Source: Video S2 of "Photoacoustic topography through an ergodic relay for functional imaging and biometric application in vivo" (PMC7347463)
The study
The authors image blood vessels in anaesthetised female Swiss Webster mice with a single ultrasound detector. Laser light absorbed by blood produces sound, which a prism (the ergodic relay) scrambles differently for each position. A slow point-by-point calibration records these responses; later widefield laser shots are decoded with them into images.

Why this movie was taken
It belongs to a test of vessel patterns as biometric identification. Cortical vessels are imaged through the intact skull, scalp removed. Left: calibration images of mouse 1 (top) and mouse 2 (bottom), for reference. Right: widefield recording of mouse 1, reconstructed with mouse 1's calibration (top, "matched") or mouse 2's (bottom, "mismatched"). During the recording the mouse was detached from the relay and reattached at the same position. Grey level is normalized photoacoustic amplitude (0 black, 1 white). Scale bar 500 µm. No clock is printed; the frame interval is not stated.

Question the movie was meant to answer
How do the widefield reconstructions compare with the calibration images, depending on which calibration is used and whether the mouse is in contact with the relay?

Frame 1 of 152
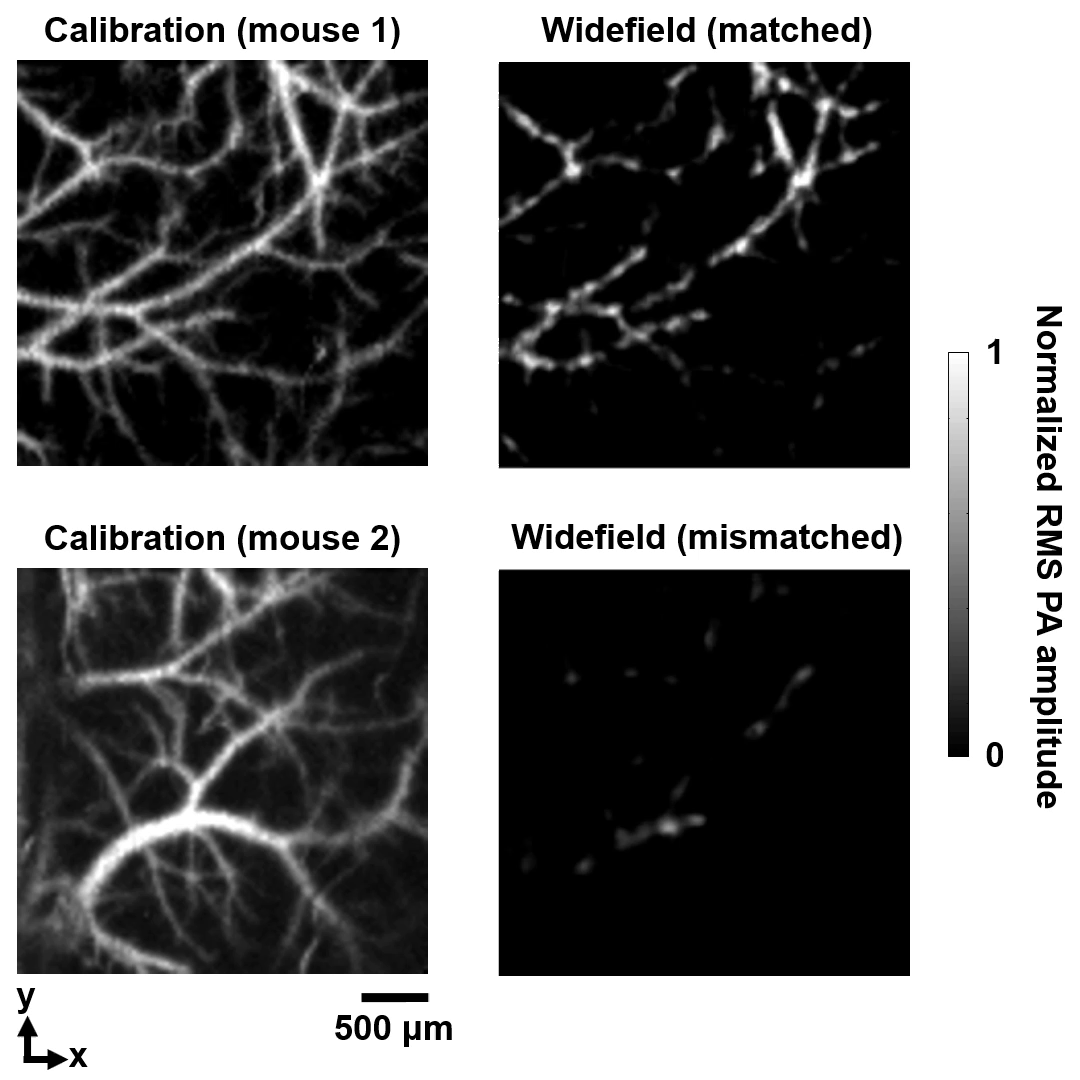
The system is the blood-filled vessel network over the cortex of an anaesthetised mouse, seen through intact skull. Haemoglobin in red cells absorbs each laser pulse, warms and expands slightly, and launches ultrasound, so the contrast is the blood itself. The larger trunks are probably pial arteries and veins, which this image cannot tell apart. Each animal's branching is its own: mouse 1 has long oblique trunks meeting at several junctions, whereas mouse 2 has a thick arched vessel with a rising branch. The experiment asks whether that individual layout can act as an identity key, and whether decoding depends on the head touching the relay.

Mouse 1 appears to be coupled now, because its own calibration recovers its main trunks and junctions in their correct places. The vessels look beaded and many fine branches are missing, which probably reflects weak signal and imperfect decoding rather than interrupted flow, since the calibration shows them continuous. With mouse 2's calibration, the same blood yields only faint fragments. These fall roughly where the two networks happen to overlap, such as along part of mouse 2's arch, so probably only coincident absorbing sites decode. Neither animal's network is recovered there.

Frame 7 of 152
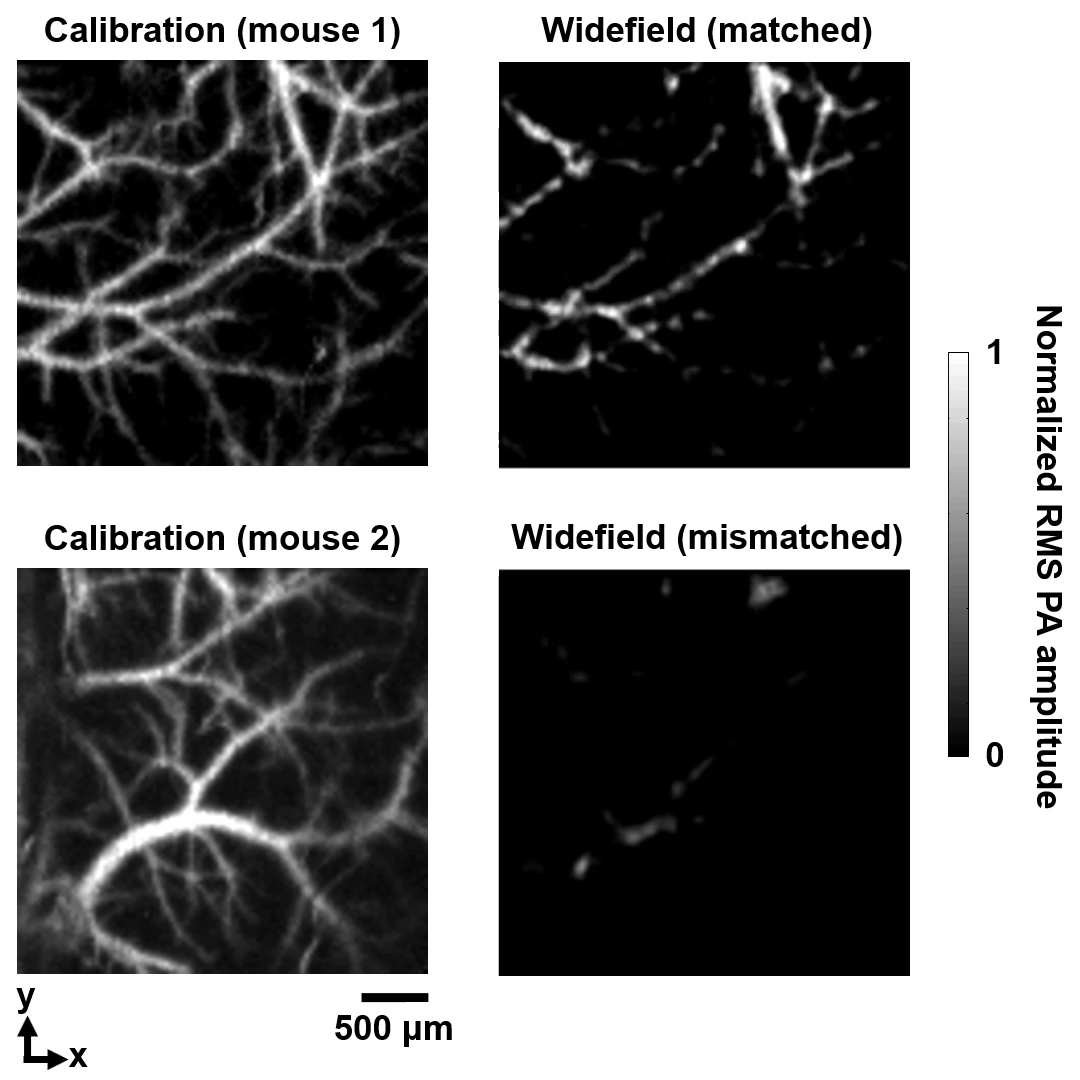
Mouse 1's vessel network keeps its layout, and the head still appears to be coupled to the relay: its own calibration again places the main trunks and junctions where the reference shows them, with almost the same total brightness. What changes is which segments decode well. The middle of the long oblique trunk, broken before, is now nearly continuous, while its stretch just below the upper junction has faded to a thin remnant. A gap that shifts along one vessel while the blood on both sides stays visible supports the earlier view that the beading comes from variable signal or decoding. Stalled flow is an unlikely cause, since blood that stops moving still absorbs light.

The mismatched decoding still recovers neither network. Its fragment near that faded trunk has also dimmed, and a patch at the upper edge, barely visible before, has strengthened where mouse 1's vessel is strong and one of mouse 2's branches passes. This strengthens the idea that these fragments mark chance overlaps between the two anatomies.

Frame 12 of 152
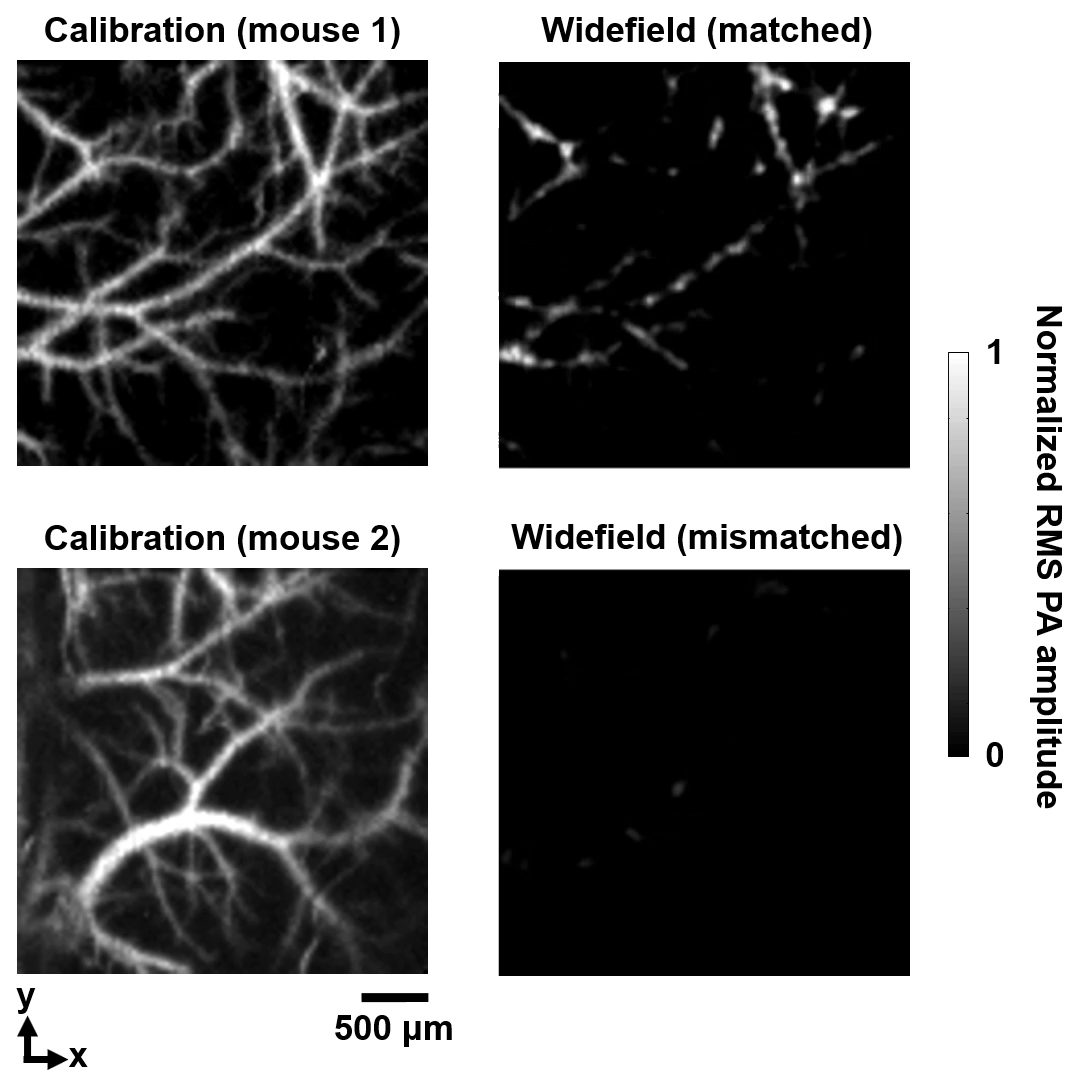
Mouse 1's vessels are still in place and the head probably still touches the relay, but less of the blood pattern is being recovered. With its own calibration, the long oblique trunk has broken back into beads, the lower-left crossing has dimmed and most fine branches are lost, yet what remains still lies on the reference anatomy. The loss is uneven: the short branch hanging from the upper junction and an oblique branch below the long trunk are clearer, and the lower-left vessel is brighter at its edge. A general fall in blood volume would not readily explain that mix. Weaker or slightly altered coupling, or shot-to-shot noise, is more likely, and this frame cannot separate them.

Mouse 2's calibration now yields almost nothing. Its clearest remaining speck lies where mouse 1's trunk coincides with the junction of mouse 2's arch and rising branch, which fits chance overlap. Both decodings use the same recording, so their joint fading hints at a shared signal change, though it could still be flicker.

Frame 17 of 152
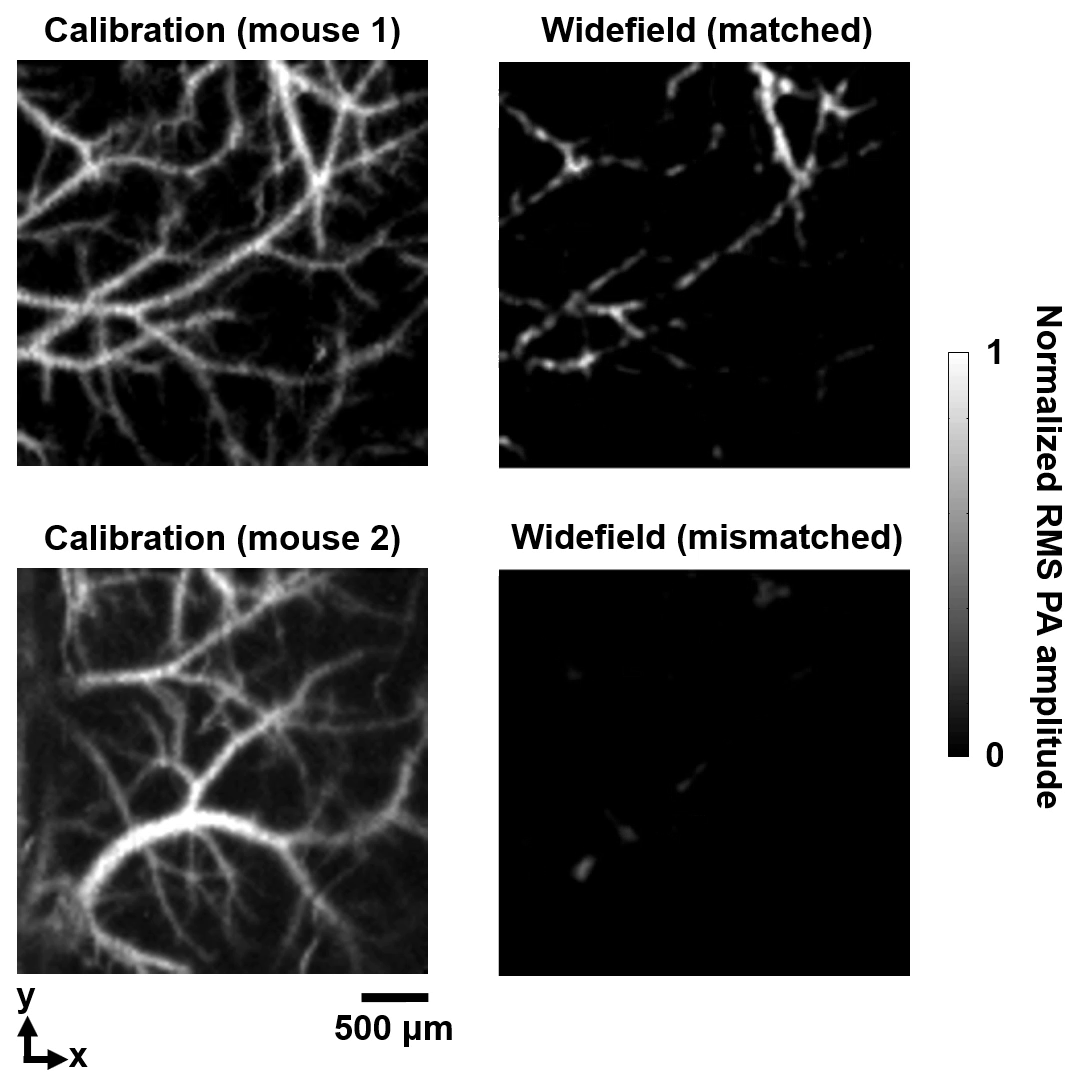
Mouse 1's vessels are decoded somewhat more completely again, so the head probably never lost contact with the relay. The recovery is only partial: total decoded brightness is about 70% of what it was at frame 7. Part of the last dimming was therefore reversible fluctuation in signal or decoding, but a slight weakening of contact is not excluded. With mouse 1's own calibration, the long oblique trunk reconnects to the upper junction, the lower-left crossing regains its forked outline, and faint pieces of finer vessels return at lower right. Other segments weaken at the same time, including the lower-left vessel at its edge and the branch entering the upper-left junction. Blood redistributing among vessels could in principle do this, but such patchy exchange on a fixed layout fits variable decoding better.

With mouse 2's calibration, a few fragments brighten but form no network. The strongest lies where mouse 2's arch overlaps mouse 1's lower-left vessel, at a spot that also brightened in the matched decoding. That shared position adds support for chance overlap of absorbing sites.

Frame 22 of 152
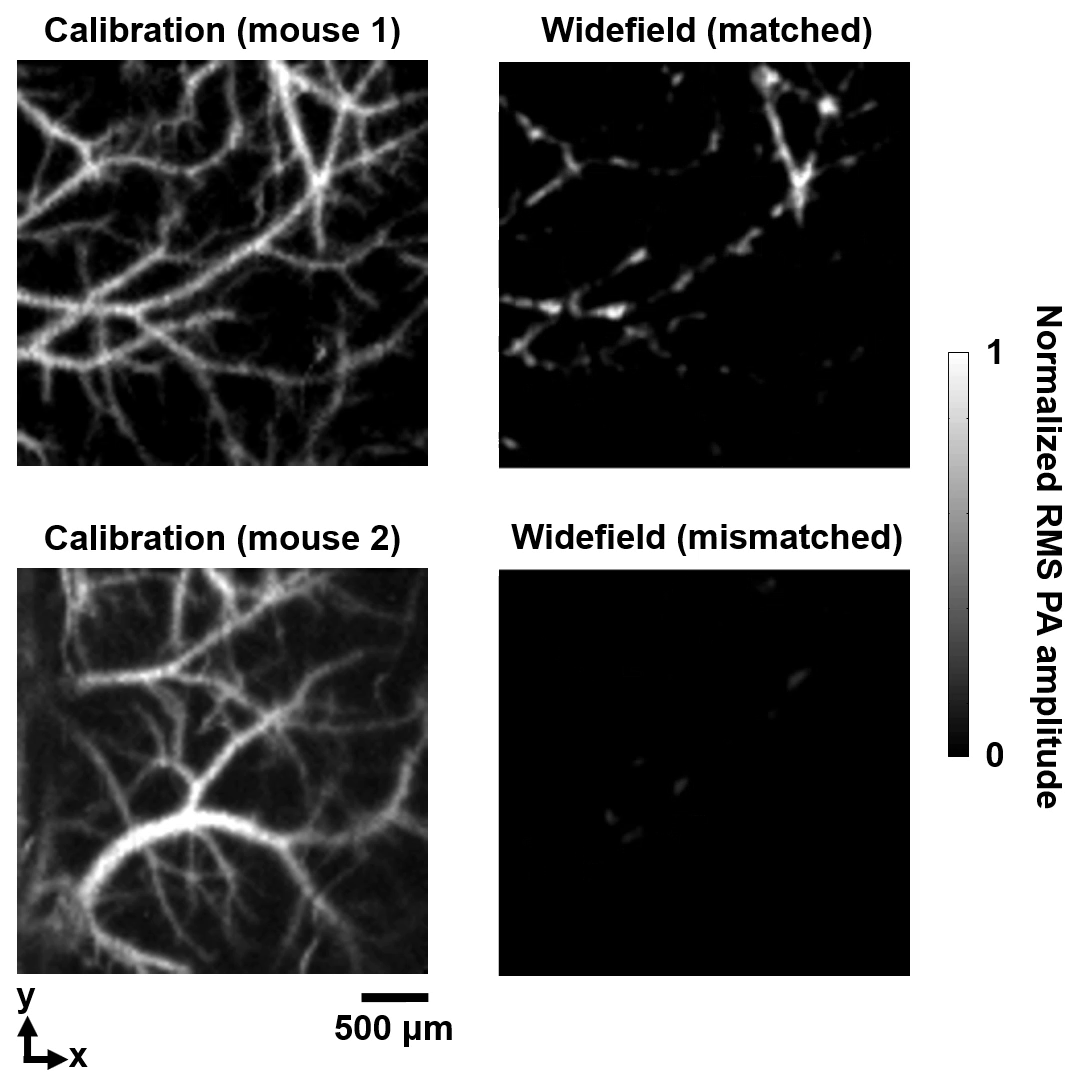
Mouse 1's vessel layout is unchanged and the head is probably still coupled to the relay, with different stretches of the same network being recovered and the total slipping back to the level of frame 12. With its own calibration, the long oblique trunk is beaded again and the lower-left vessel has dimmed. Meanwhile the upper junction brightens together with the root of its short hanging branch, although the tip of that branch is lost, and the horizontal trunk brightens on either side of the lower-left crossing. Vessel tone or blood volume could change locally, but neighbouring segments of one trunk rising and falling in opposite directions fits fluctuating signal or decoding better, so I would not call this a vascular response.

With mouse 2's calibration, still no network forms. The fragment on its arch disappears as mouse 1's lower-left vessel fades there, and another brightens where a mouse 2 branch passes close to mouse 1's strengthening upper junction. This paired loss and gain is compatible with chance overlap, but most fragments faded together, so a weaker overall signal could explain the losses too.

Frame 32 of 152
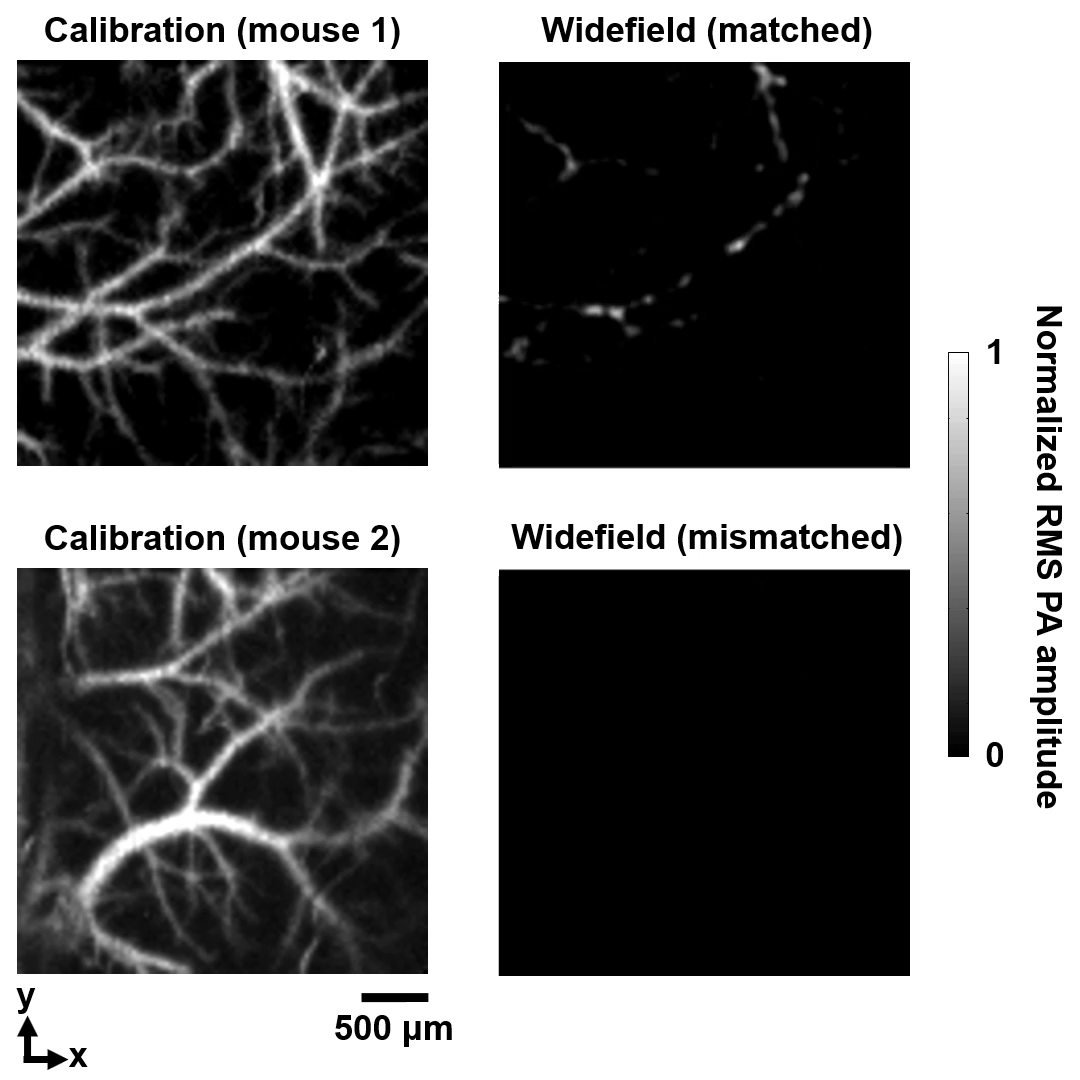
Mouse 1's blood pattern is recovered much less completely, probably because less usable sound is reaching the detector through the head-relay contact. The loss comes in two successive steps, with total decoded brightness dropping first to about 60% and then to about a quarter of its value at frame 22. With its own calibration, the short hanging branch goes first, then the upper junction drops out and the oblique branch above the lower-left crossing is lost. The lower-left vessel brightened briefly, then fell too. Parts of the long oblique trunk and the horizontal trunk persist as beads, so the head has probably not fully detached. The fading is broader and steadier than the patchy exchanges before, so loosening contact is the likeliest cause. A real fall in blood content this widespread seems less likely, though not excluded.

Mouse 2's calibration now returns nothing visible. Its fragments vanished at the first step, while the upper junction was still decoded, and none returned as the lower-left vessel brightened. The fragments therefore seem to follow the overall strength of the recording more than any single vessel.

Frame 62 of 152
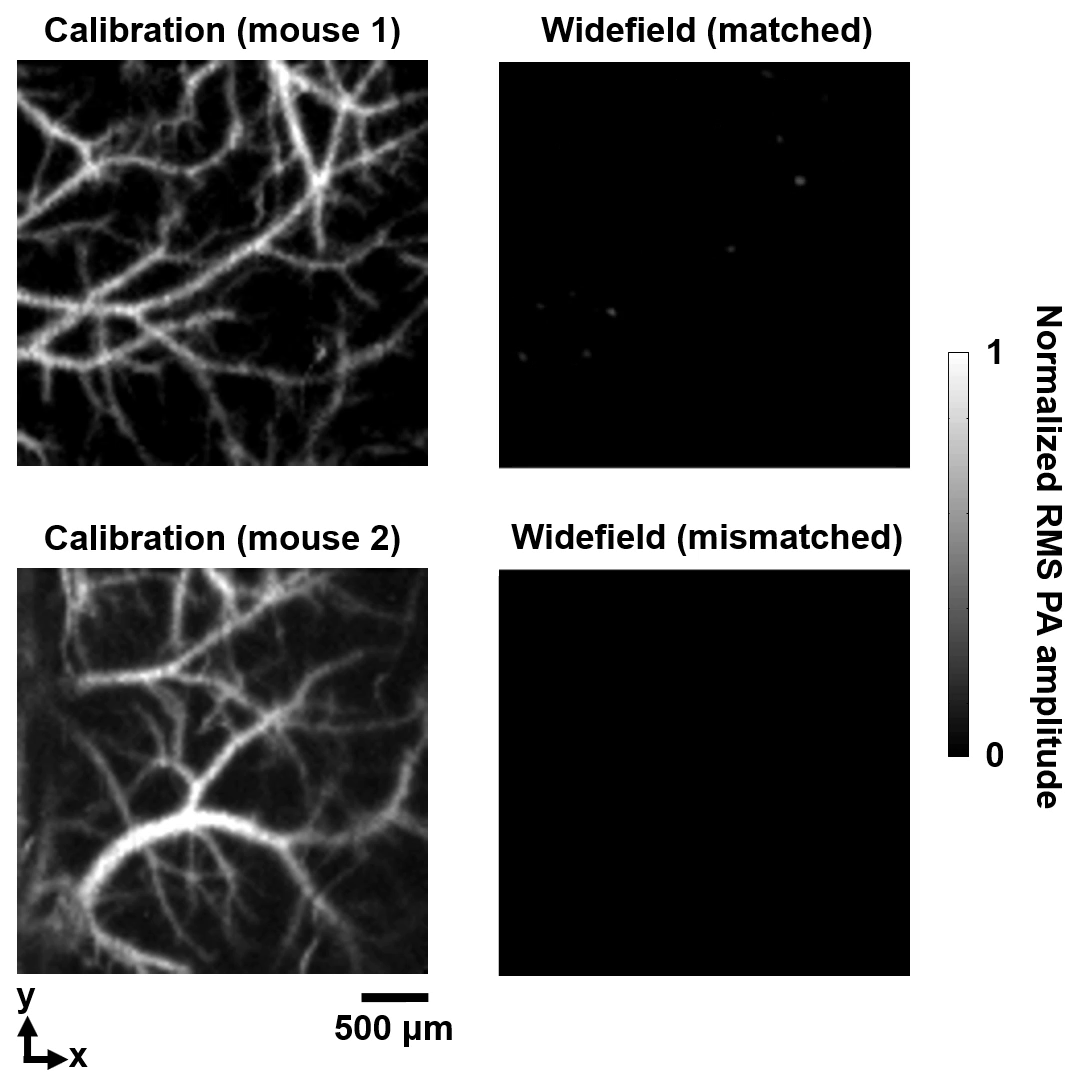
Mouse 1's head has probably detached from the relay, so ultrasound from its blood no longer reaches the detector in the form its calibration recorded. After the fading of the last interval, the trunks collapsed into scattered specks from one reconstruction to the next and stayed lost in every later one, apart from a short stretch of the trunk above the upper junction that reappeared briefly. Decoded brightness stayed below about 4% of the starting level. A stepwise loosening followed by sustained loss fits the background's account of detaching the mouse. These images alone cannot exclude lost perfusion or lost laser light, and because each reconstruction is held for several movie frames they cannot show how fast the loss was. The vessels are presumably still perfused but acoustically disconnected.

Every speck left sits on one of mouse 1's vessels, including the upper junction and the lower-left crossing. Residual contact could explain them, but so could noise. In this method, the image is assembled from responses stored at calibrated positions (PMC10098145), and those responses are strongest where there is blood. Correct position alone is therefore weak evidence of coupling; the extent and brightness of the recovered network say more.

Mouse 2's calibration still recovers nothing, so without contact neither key reveals a network.

